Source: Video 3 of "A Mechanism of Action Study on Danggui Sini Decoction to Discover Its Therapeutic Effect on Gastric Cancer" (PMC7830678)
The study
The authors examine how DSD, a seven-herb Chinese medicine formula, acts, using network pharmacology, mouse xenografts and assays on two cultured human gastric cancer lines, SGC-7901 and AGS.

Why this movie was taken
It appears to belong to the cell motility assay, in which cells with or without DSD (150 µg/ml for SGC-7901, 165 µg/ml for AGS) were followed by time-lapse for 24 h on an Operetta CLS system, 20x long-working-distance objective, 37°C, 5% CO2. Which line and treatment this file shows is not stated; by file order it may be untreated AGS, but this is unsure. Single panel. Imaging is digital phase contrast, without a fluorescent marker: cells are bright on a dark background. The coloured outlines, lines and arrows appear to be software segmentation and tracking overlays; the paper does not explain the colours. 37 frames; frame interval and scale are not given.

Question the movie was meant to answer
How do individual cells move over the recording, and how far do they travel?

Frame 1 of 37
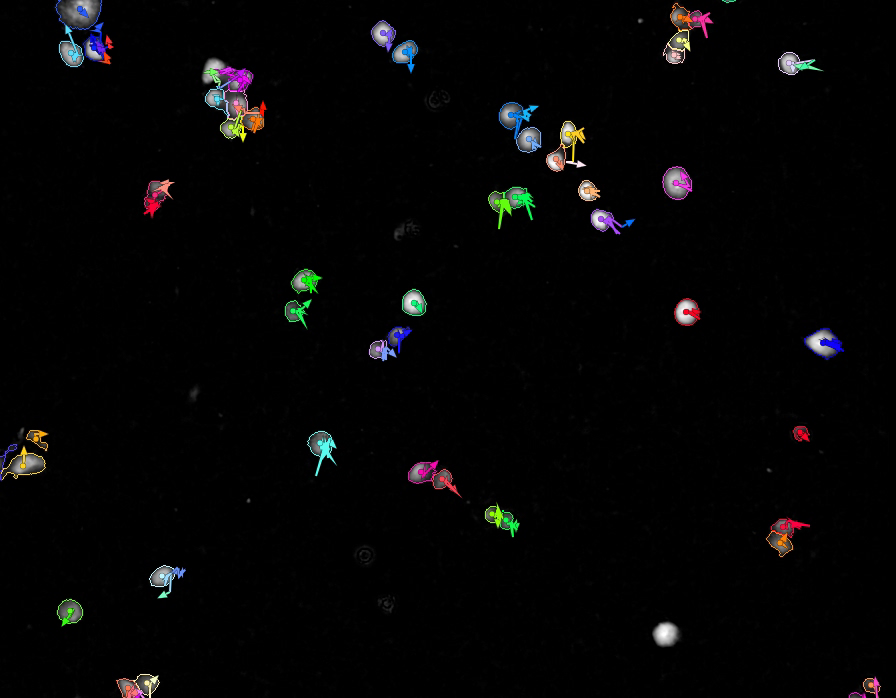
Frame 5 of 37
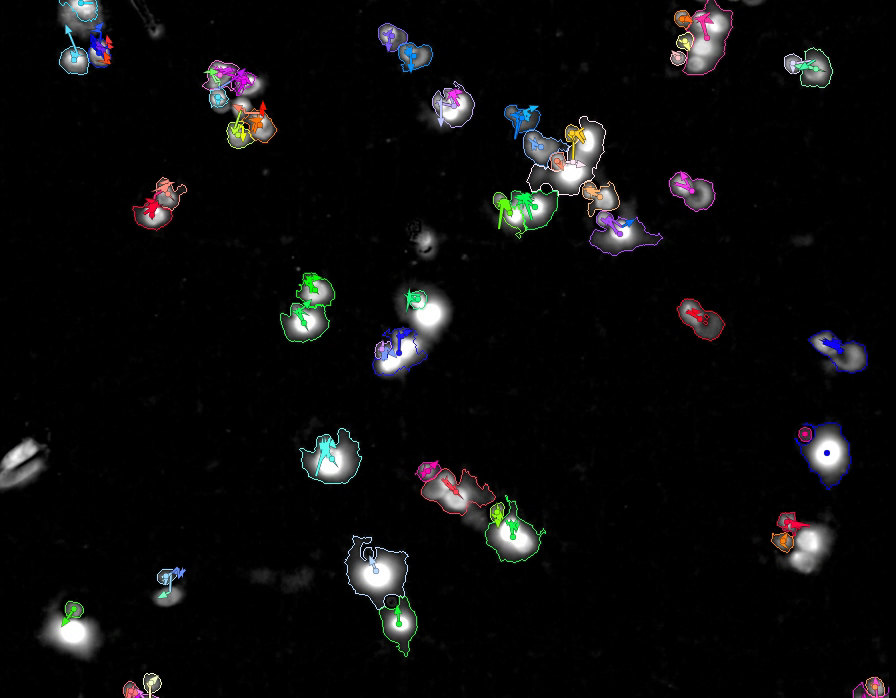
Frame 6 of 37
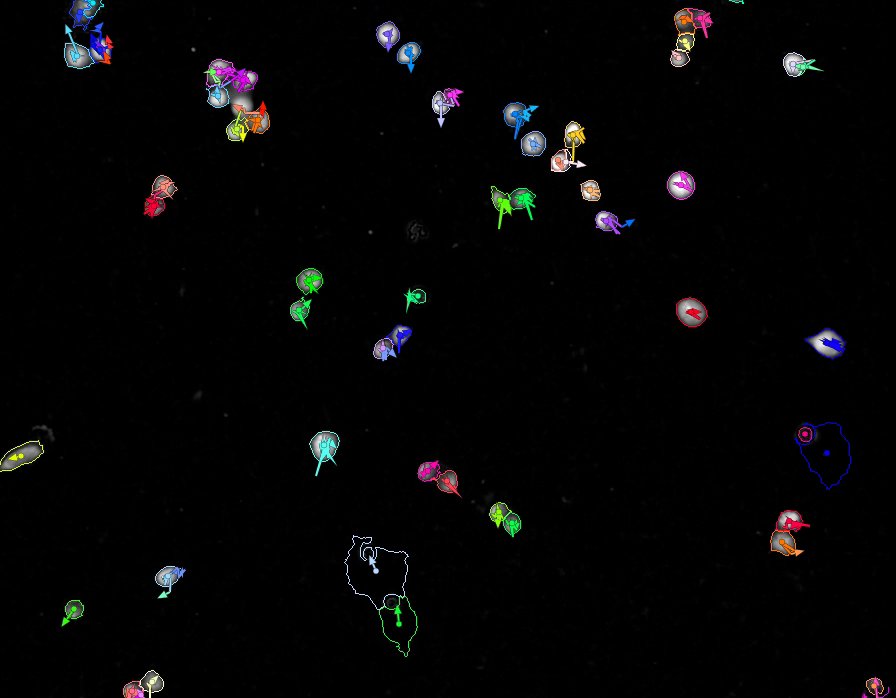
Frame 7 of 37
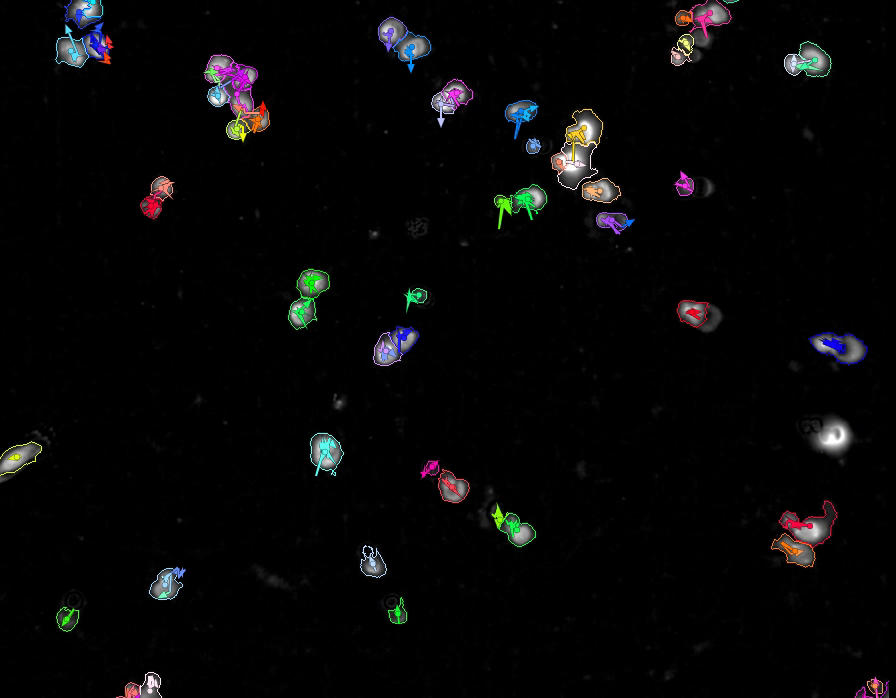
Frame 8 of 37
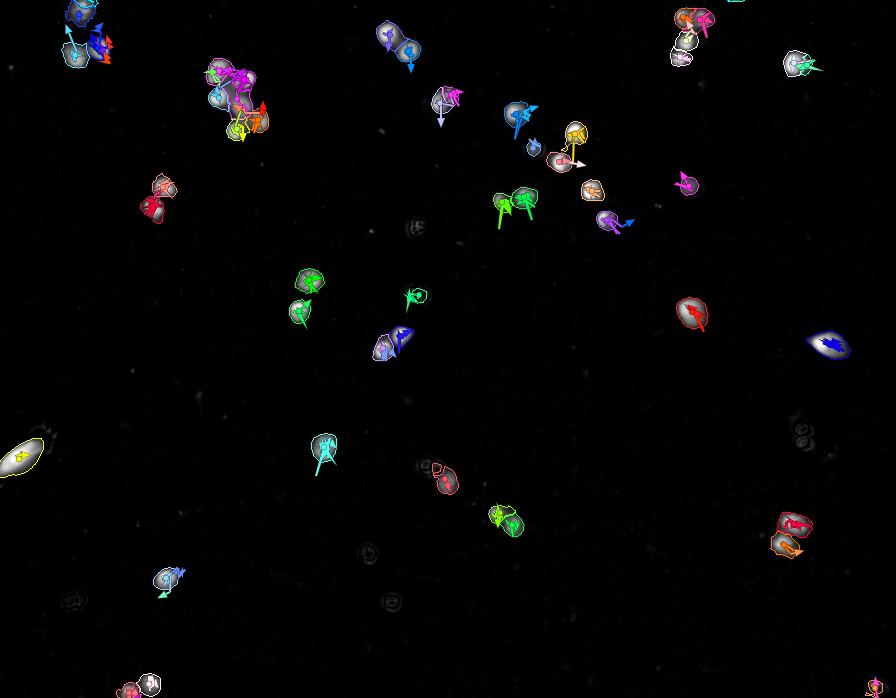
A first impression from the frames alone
Paired neighbours round almost together in some pairs and far apart in others. Seen: three upper-field pairs round with small gaps late in the movie. The bridged neighbours round by frames 33 and 35, the pair below them both shrink in frame 34, and the pair that filled in from a double ring at the start rounds in frames 35 to 36. Other pairs are less tight: the central pair rounds around frames 7 and 11, and the pair left of centre around frames 18 and 29. Established: sister cells often have correlated cycle lengths. Inference: the tight pairs may be sisters sharing cycle timing, and the loose pairs may be unrelated cells that adhered. Kinship is supported only for the double-ring pair, and none of the three late pairs has split by the end. The upper-field pairs also lie close together, so a local cause of contrast loss is possible.

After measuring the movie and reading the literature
Touching cancer cells often round near-synchronously, probably as sisters
In one time-lapse of gastric cancer cells, touching nearest neighbours mostly either both rounded up or both did not (17 of 17 pairs by eye, 15 of 17 by software), typically a few frames apart, as expected of sister cells, but kinship was not observed for these pairs.

The test that matters, tracked sisters against touching non-sisters, cannot be run here: the pairs were born before the movie began, and the late pairs have no outcome before it ends.

What is seen is as the first reader described. The bridged neighbours lose their bright, spread appearance at frames 33 and 35, the pair below at 34, and the double-ring pair by 35. The central pair rounds at 7 and 11, the top pair at 16 and 20, and the left pair at about 19 and then 29 by eye or 22 by software. Rounding usually means division: about 19 of 28 rounded cells refill as two, 3 vanish and the late 6 are unresolved.

Across all 46 starting cells, 17 of 17 nearest-neighbour pairs were concordant by eye, both rounding or neither, and 15 of 17 by software. In the ten rounding pairs the mean gap was 4.7 frames against 11.1 for shuffled times.

Several measurements cut against a simple reading. Without the three late pairs that prompted the finding, the gap is no longer clearly small (p 0.05 to 0.28). Nearby cells that are not pairs are also unusually concordant out to 80 pixels (20 of 25 at 42-80), so part of the pattern is regional. Onset gaps, however, are not small at that range (13.5 frames), and replacing partners with other local cells gives worse concordance and longer gaps. More onsets than expected follow defocused frames, 17 against 9.6. Close contacts inside clusters have similar gaps, so contact and kinship cannot be separated.

Kinship remains the best inference, at about 60%. Daughters born in the movie stay touching. In video1 one pair seen to separate re-rounds at 33 and 35, and an adjacent spindle pair rounds at 17 and 18 and both divide; these were hand-picked. video2 is mixed, with adjacent cells where only one rounds.

The reader's second inference, that loose pairs are unrelated adhered cells, is not supported. One spread of gaps fits all ten pairs, and the 10-frame gaps are ambiguous matches or an uncertain onset.

Scoring was by eye and not blinded; frame interval, line and treatment are unstated. The source paper uses these movies for distance and speed only. Sister correlation is well known in other cancer cells, with proximity controlled. This is an ordinary new example.

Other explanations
1) Regional or focus-related effect (about 20%). For: raised concordance to 80 px (20/25); the three late pairs lie within 141 px (spread p=0.012 among 17 pairs, 0.067 among 10 rounding pairs); 17 of 28 onsets fall at or just after defocused frames (9.6 expected, p=0.004). Against: onset gaps at 42-120 px are no smaller than chance (14.6 against 11.1); local partner swaps; nearby daughters stay bright through 35; most rounded cells refill as two. The regional concordance could itself be cousins in clones: untested.
2) Coincidence plus selection of late pairs (about 12%). For: gap p=0.05-0.28 without them. Against: 14/14 concordance.
3) Detachment or death rather than mitosis: seen in 3 of 28 (top pair, one upper-field cell); possible for the late six.
4) Contact- or bridge-coupled mitotic entry between non-sisters (about 5%): not separable from kinship here.

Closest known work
Nearest: PMC6299096 (opened, passages read): colon cancer cells, sister intermitotic times correlate (rho 0.73, 80 pairs); unrelated cells at similar distances do not share fate as sisters do. Same idea and proximity control; it has tracked births, which this movie lacks. PMC7018508 (opened): sister and cousin cycle correlations in human cancer and mouse ES cells, no spatial trend detected. PMC13624361 (opened): sister correlation in untreated MDA-MB-468. PMC6303304 (abstract only): sister correlations in micro-trenches. Left as new: only the example in a gastric cancer movie; two searches naming AGS or gastric cells found none.

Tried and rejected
Automatic onsets alone: differ from the eye in 6 of 46 cells, so both are reported. Ring stage as always mitosis: rejected, 3 of 28 vanish. Purely regional cause: pairs still stand out after local partner swaps, but regional concordance is real. Two classes of pair: not needed. Local dimming at 33-35: nearby cells stay bright. Times in hours: frame interval not given.

